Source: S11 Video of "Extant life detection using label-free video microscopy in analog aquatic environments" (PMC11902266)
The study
The authors take a field-deployable digital holographic microscope to extreme aquatic and icy sites and ask whether motion, shape and optical properties can serve as signs of living microbes.

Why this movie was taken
It is the in situ recording of untreated water from the hypersaline pool at Badwater Basin, Death Valley, a natural mixed sample. There is no stain or label. Light is a 405 nm laser; holograms are reconstructed numerically into grey-scale images. This appears to be an amplitude reconstruction (not stated), where contrast comes from absorption and scattering; ring patterns are typical of out-of-focus objects. Single panel. Red arrows were added by the authors to mark objects of interest. The number at top left (0 to 91) appears to be a frame count, not a time. Acquisition is at most 15 frames per second; the exact interval for this clip is not stated. Scale bar 50 µm.

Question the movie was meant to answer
Do any objects in the untreated pool water move in a way that passive motion (Brownian motion, fluid flow, sinking or floating) would not explain, and what sizes are they?

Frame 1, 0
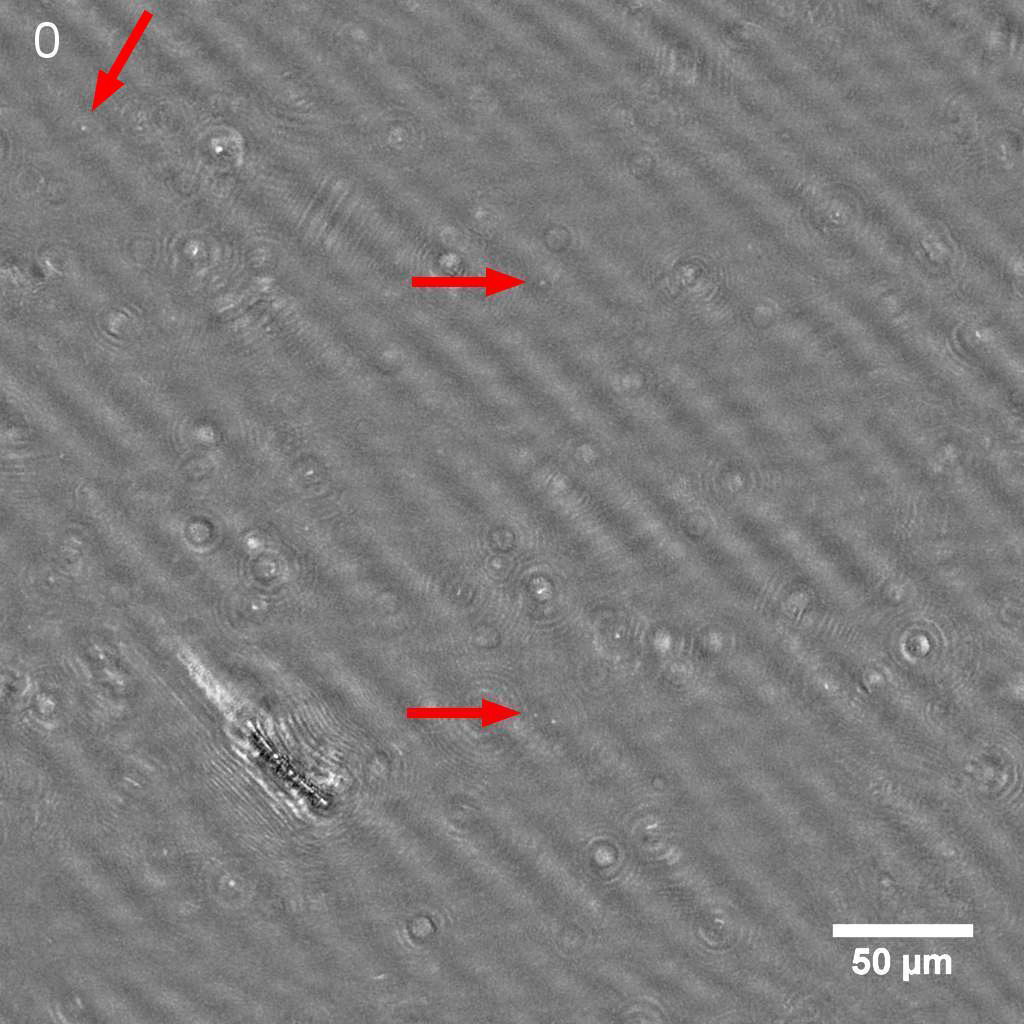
Badwater's pool is a salt-saturated or nearly saturated brine in which living cells share the water with mineral grains and organic debris. In other hypersaline waters the residents are mostly haloarchaea and salt-tolerant bacteria about a micrometre across, plus some larger algae. They balance the external salt by accumulating ions or small organic solutes, and motile species swim by rotating archaella or flagella, typically at a few to tens of micrometres per second. Since the sample is unlabelled, only absorption and scattering reveal an object here, and neither separates a cell from a grain. The experiment therefore looks for self-driven motion: a swimmer should hold or change its course independently of its neighbours, whereas drift carries nearby particles together and Brownian motion only jitters them.

At this first moment the water holds a sparse, mixed population. The authors' arrows mark specks roughly 1–2 µm wide, the size of single prokaryotes, with two lying a few micrometres apart near the lower arrow. Many ringed objects are probably particles or cells at other depths, so their rings overstate their size. The elongated body, about 45 µm long, could be a crystal, debris or a larger organism. A single frame cannot show which objects are alive or swimming.

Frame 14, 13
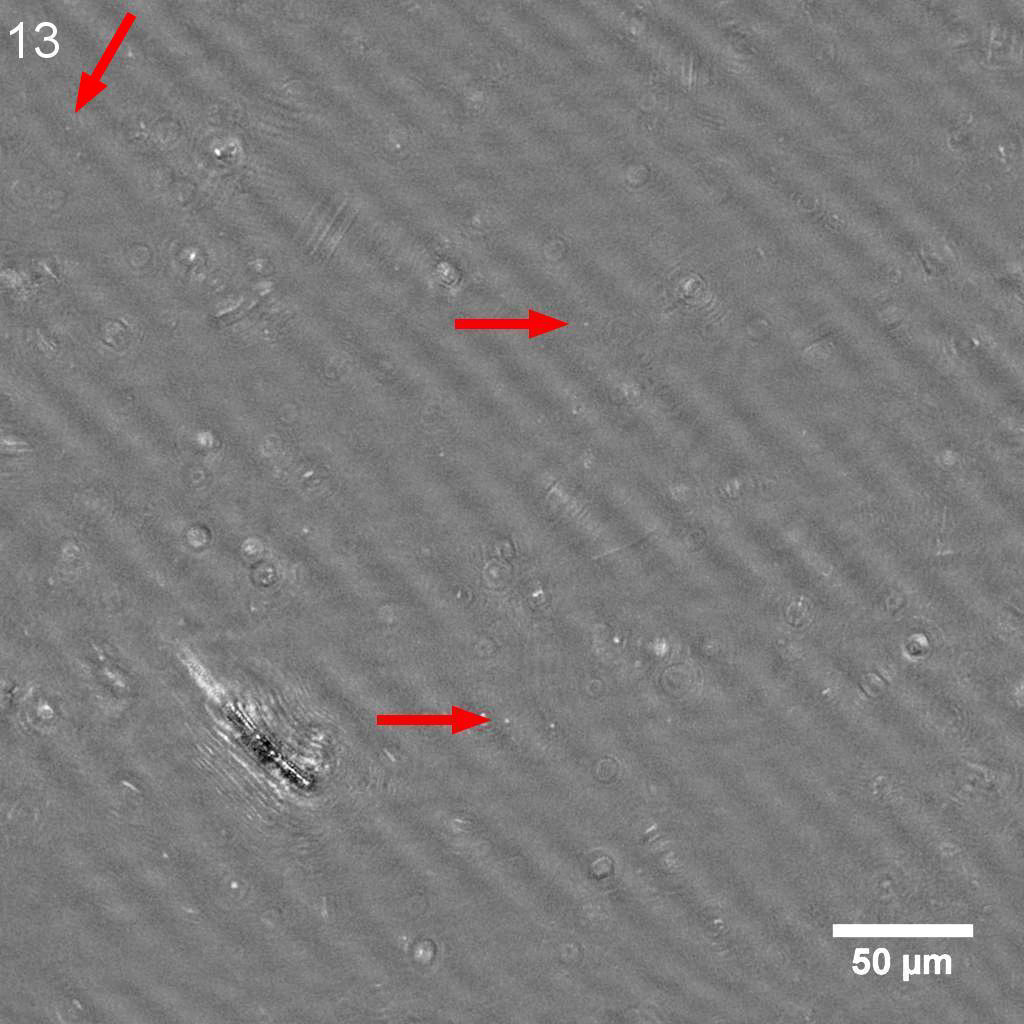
All three marked specks are moving independently of the water around them, as swimming cells would. The one at the middle arrow travels about 22 µm along a nearly straight diagonal while most other objects drift only 1–3 µm. At the lower arrow, one of the pair moves off by about 10 µm and its sharp neighbour barely moves, so their gap widens from about 7 to 17 µm. The third speck darts about 8 µm across the drift in the first four counts, halts until about count 7, then comes back by 2–3 µm. A shared current should not separate them like this unless they lie at different depths.

If counts are a fifteenth of a second apart, the first two average about 25 and 12 µm/s. Four counts repeat the previous image, so the true figures could be nearer 36 and 17 µm/s. Either is plausible for flagella, but cultured haloarchaea average only about 2 µm/s (PMC7478972). Brownian motion would carry a 1–2 µm body only about a micrometre in a second.

The elongated body also advances, by about 9 µm along its own axis and against the slow drift. Its front and rear shift together and its length stays near 42 µm, so the whole body is moving. The pale streak ahead stays where it was and is being covered, so it is probably a background-subtraction trace rather than part of the body.

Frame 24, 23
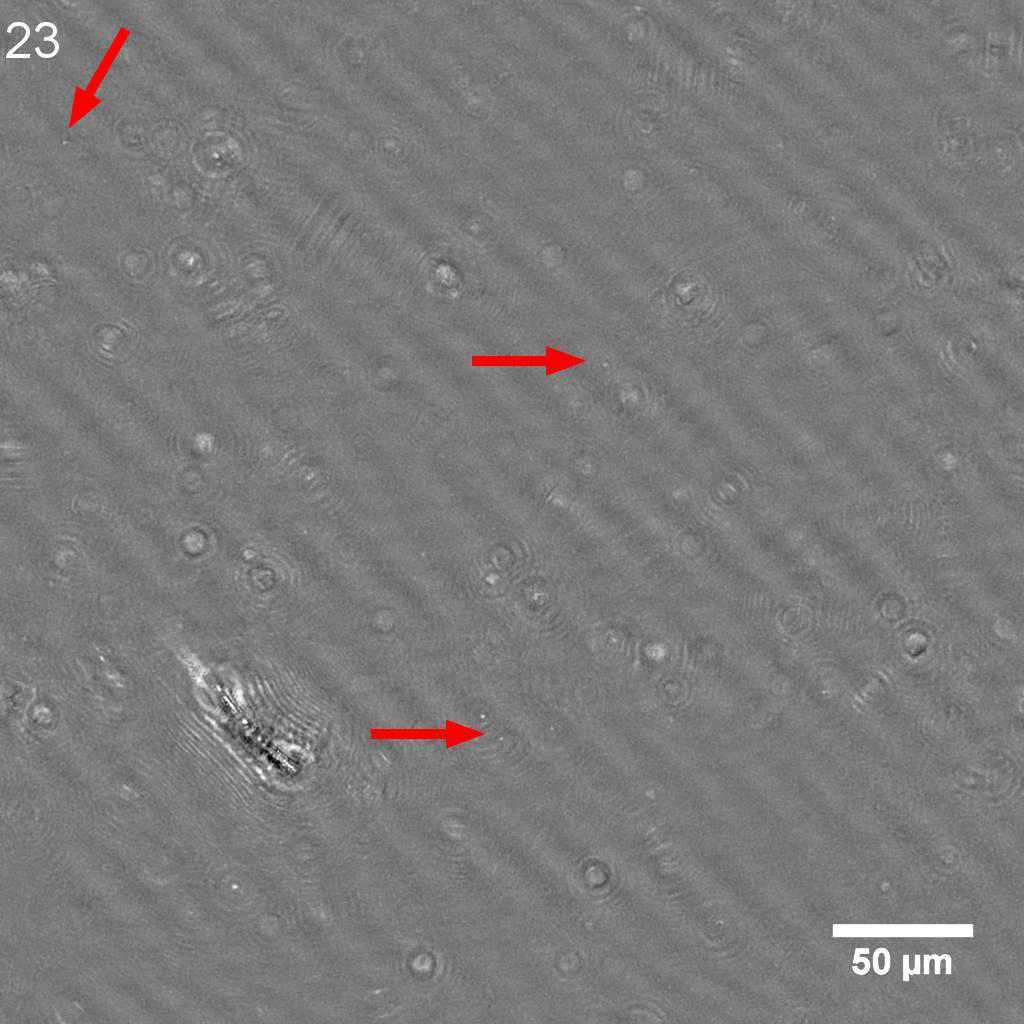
The speck at the middle arrow is still behaving like a swimmer, holding its course and pace. It covers about 16 µm in 10 counts, close to its earlier rate, or about 24 µm/s if counts are a fifteenth of a second apart. Its diagonal path has a component along the slow drift, but the drift carries other objects only 1–2 µm, so it cannot account for the distance. Sinking alone would not explain this path if neighbours share its depth. A persistent run like this fits continuous rotation of a flagellum or archaellum, though neither is resolved.

The lower marked speck advances 6–7 µm and has turned to run more nearly along the drift. Two sharp specks beside it hardly move, and these are the best control because they probably lie near its depth. The third speck also turns into the drift's direction and moves about 5 µm, roughly three times the typical shift, so swimming is likely but a faster local current remains possible.

The elongated body advances another 7 µm or so along its axis, against the drift, front and rear together. It is therefore translating as a whole, which flow or sinking with its neighbours would not do.

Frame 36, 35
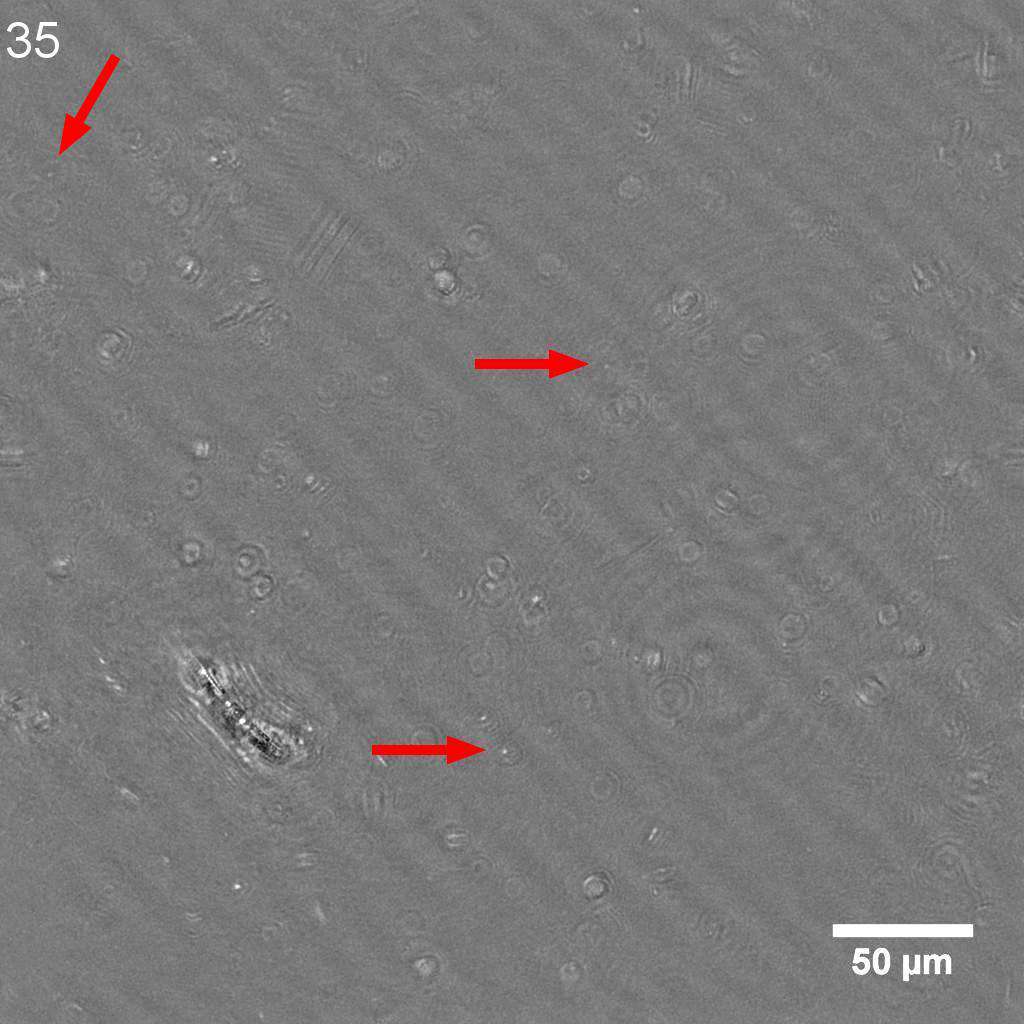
The swimmer at the middle arrow has now reversed, the strongest sign so far that it drives itself. It goes on for about 6 µm until about count 27, then retraces its path for 6–7 µm until about count 33, returning past its count-23 position. Its return runs against a steady drift of about 2 µm, so flow or settling cannot readily explain it. By count 35 it has turned outward again by 1–2 µm. In other studies, haloarchaea swim in runs and reversals (PMC7478972), and many polarly flagellated bacteria back up by switching motor rotation. Something similar is probable here, though a tight turn isn't excluded.

The third marked object now looks more like a swimmer: it advances by about 13 µm, roughly twice its earlier pace, while most objects move only about 2 µm. The lower speck moves about 5 µm and slows to almost nothing by count 33, while the sharp specks beside it shift only 1–2 µm.

The elongated body keeps gliding along its axis, by about 9 µm against the drift and at an unchanged length. It sharpens abruptly with many ringed objects after count 33, which is a focus change, but its advance runs steadily through it.

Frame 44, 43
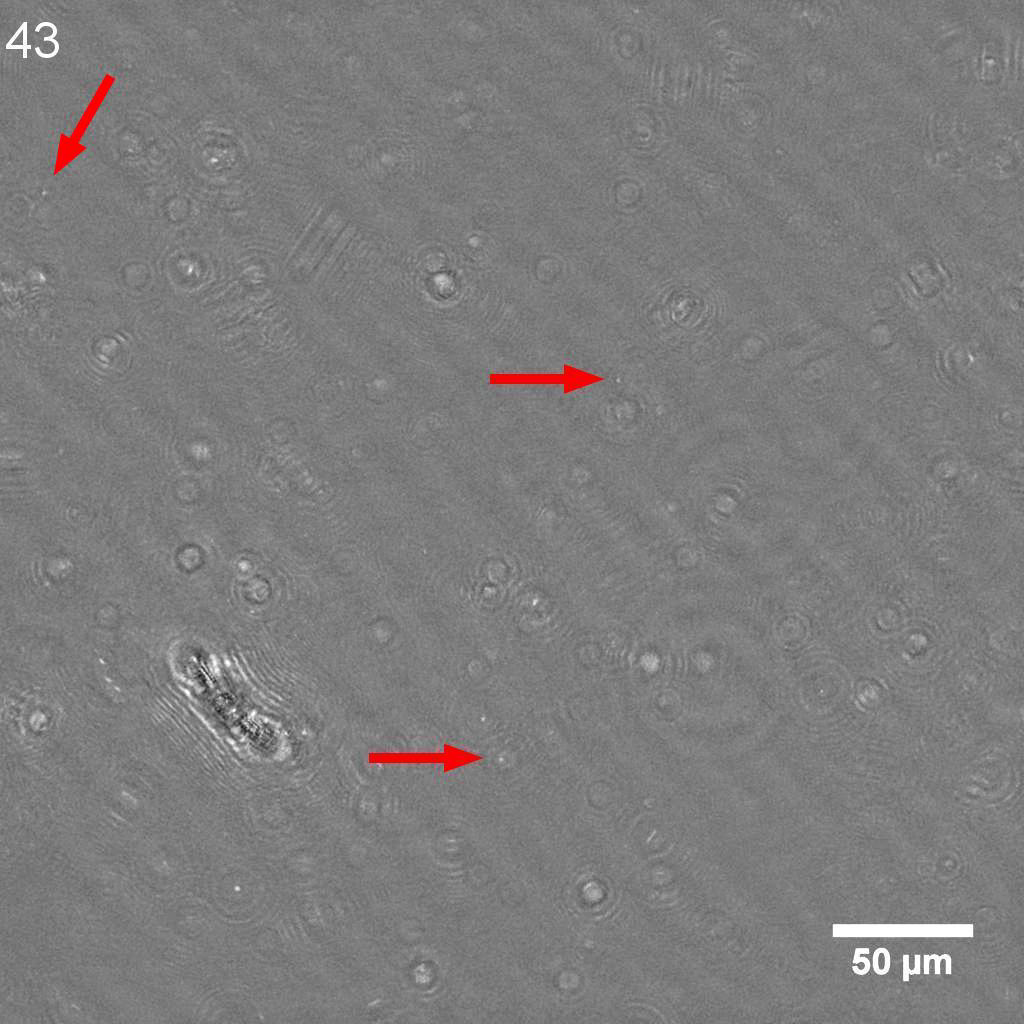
The swimmer at the middle arrow continues its second outward run, having turned back just before this interval. It advances about 6.5 µm along nearly the same diagonal while the drift carries other objects only 1–2 µm. It starts at almost 2 µm per count but slows progressively and almost halts after count 41, within about 2 µm of its earlier turning point. This back-and-forth along one line fits a motor switching rotation direction, but the archaellum or flagellum is unseen. The slowing may be a real loss of drive or a tilt of the path in depth.

The third marked speck covers another 7 µm, several times the typical shift. Because it travels broadly with the drift, swimming is likely but a faster local current remains possible. The lower speck picks up again by about 3 µm, while a sharp speck beside it stays nearly still, so slow swimming is a fair explanation.

The elongated body moves on by about 5 µm along its axis, against the drift. Its two ends still keep the same separation, so it is travelling rather than stretching or tilting.

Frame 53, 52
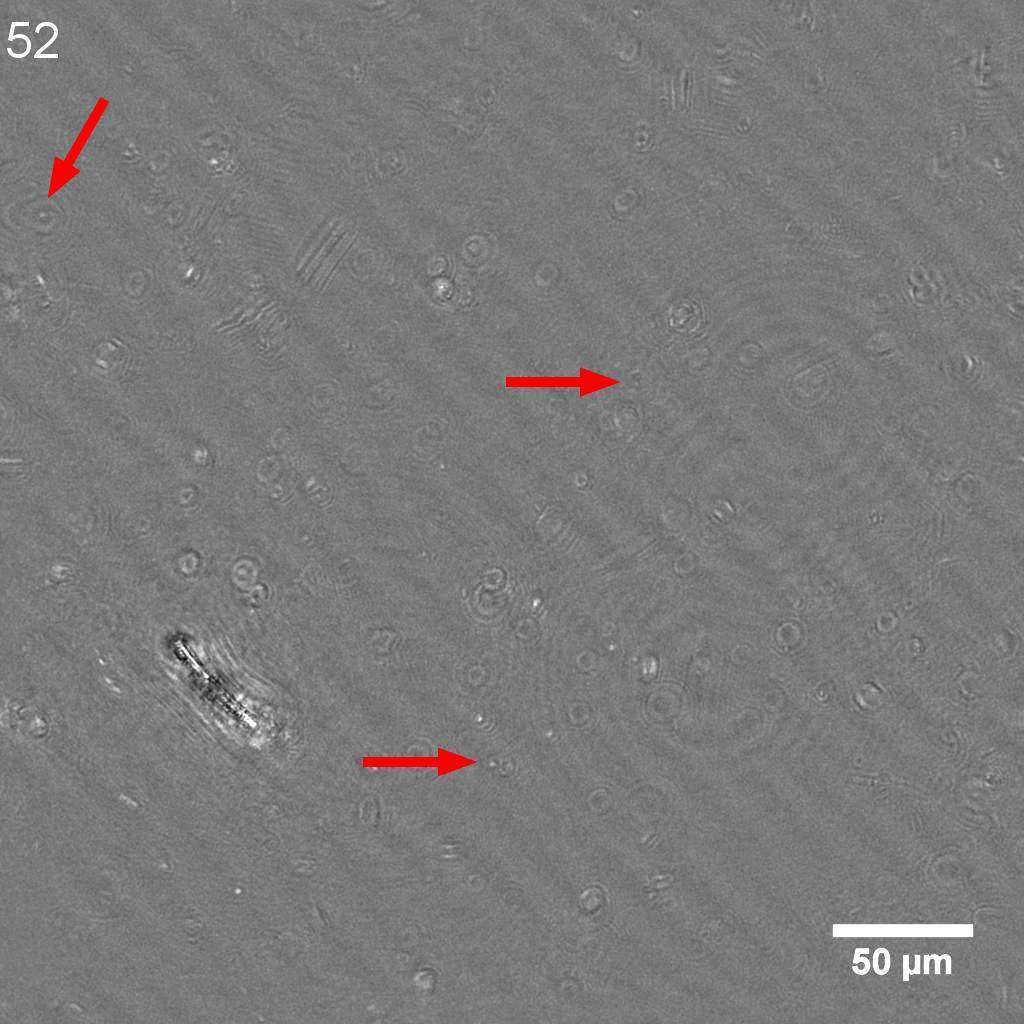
The swimmer at the middle arrow is still propelling itself, but unevenly. It covers about 6.5 µm, mostly across the drift, which carries other objects only about 2 µm. It creeps about 4 µm by count 50, then covers more than 2 µm in the last two counts, so its pace roughly doubles, from about 9 to about 18 µm/s if counts are a fifteenth of a second apart. It may be recovering from a pause or turning back into the imaged plane; the motor itself is not resolved.

The third speck continues steadily for about 8 µm, several times the typical shift. Such persistence favours swimming, although a faster current at its depth remains possible.

The lower speck moves 3–4 µm, mainly sideways, out of a ringed object it overlapped at count 43. The sharp specks beside it stay nearly still, which supports slow swimming.

The elongated body advances about 7 µm along its axis. The focal plane shifts between counts 50 and 52, so its sharper axis and many changed rings are not biological responses, but its forward motion began well before that shift and continues through it.

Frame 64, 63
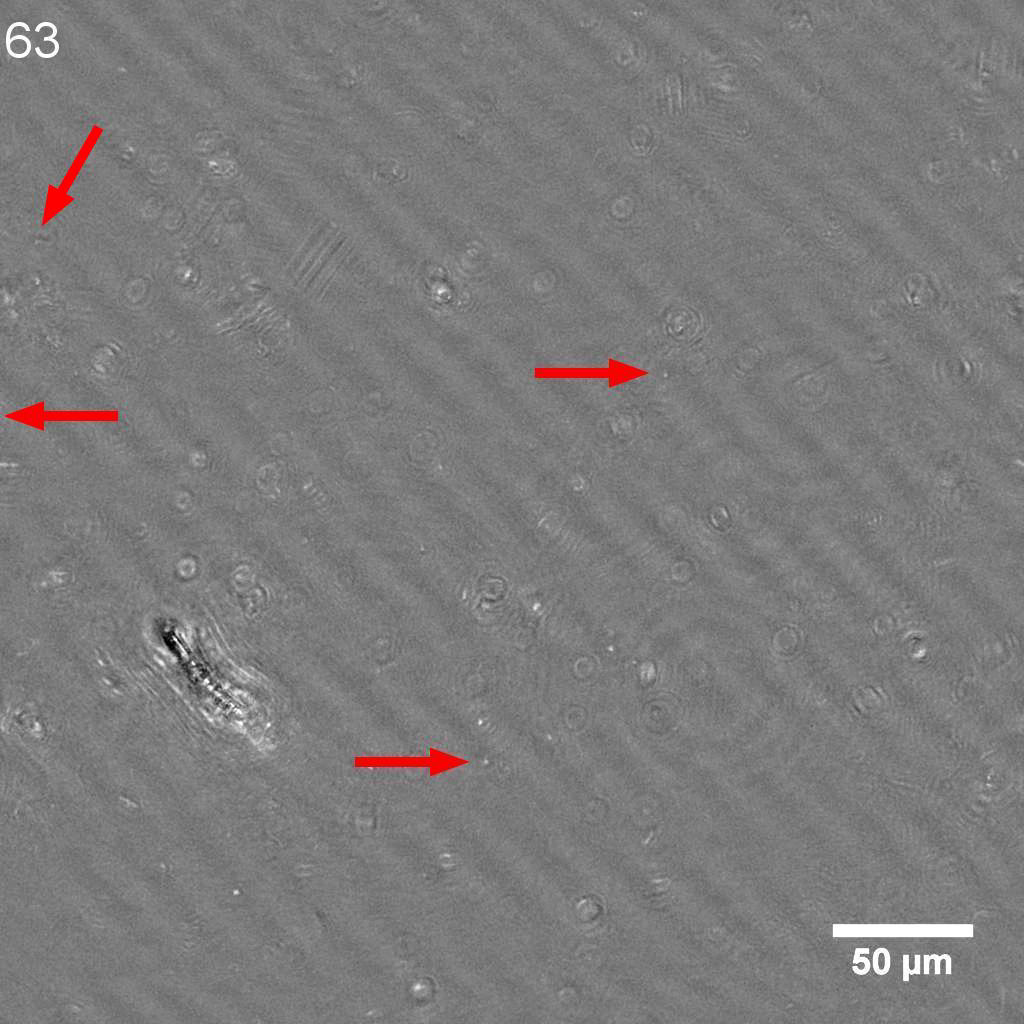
The swimmer at the middle arrow has settled into another sustained run. It covers about 11 µm at a nearly even pace, or about 15 µm/s if counts are a fifteenth of a second apart, with no visible reversal or stop. It crosses the drift and moves slightly against it, while other objects are carried 1–3 µm the other way. Continuous motor rotation in one direction would explain this. It also supports the idea that the earlier slow stretch was a brief pause or motion in depth rather than a lasting loss of drive.

The third speck advances another 10 µm, several times the typical shift but still broadly with the drift. The lower speck stops moving with the drift near count 55 and edges 2–3 µm sideways and slightly against it, while the sharp specks nearby move only about 1 µm. That change of course favours slow swimming.

A fourth arrow now marks something at the field's edge, but no body can be seen at its tip.

The elongated body continues along its axis by about 7 µm, spread over the whole interval. A pale streak like the one formerly ahead now begins to show behind it, over ground it has just left, which fits a background trace uncovered by a moving body.

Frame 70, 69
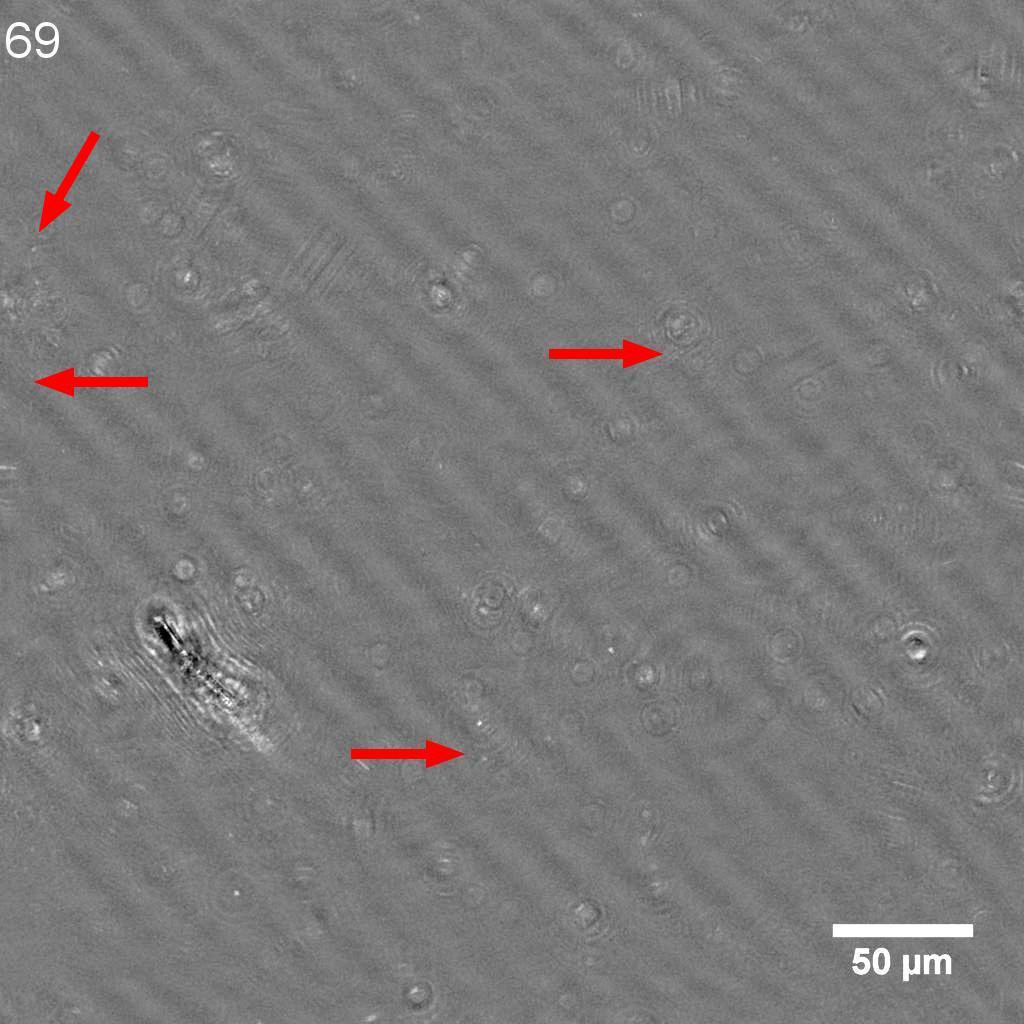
The swimmer at the middle arrow is the clearest self-driven body here, now turning more directly against the drift. It covers about 10 µm in six counts and goes about one and a half times as far in the second half as in the first, so its drive or its tilt in depth probably still varies. The ringed object it approaches is carried only 1–2 µm the opposite way.

The arrow added at the edge moves in by about 16 µm, nearly opposite to the drift. No body can be made out at its tip, however, so this candidate rests entirely on the authors' tracking and says nothing yet about size or speed.

The third speck slows to about 3 µm, still along the drift, and is almost at a standstill from count 67. Its neighbours keep drifting, so the halt fits a cell pausing better than a steady current. The lower speck shifts 1–2 µm against the slight drift of its sharp neighbours, modestly favouring slow swimming.

The elongated body advances about 5 µm along its axis against the drift, leaving more of the pale trace exposed behind it, so it is still moving as a whole.

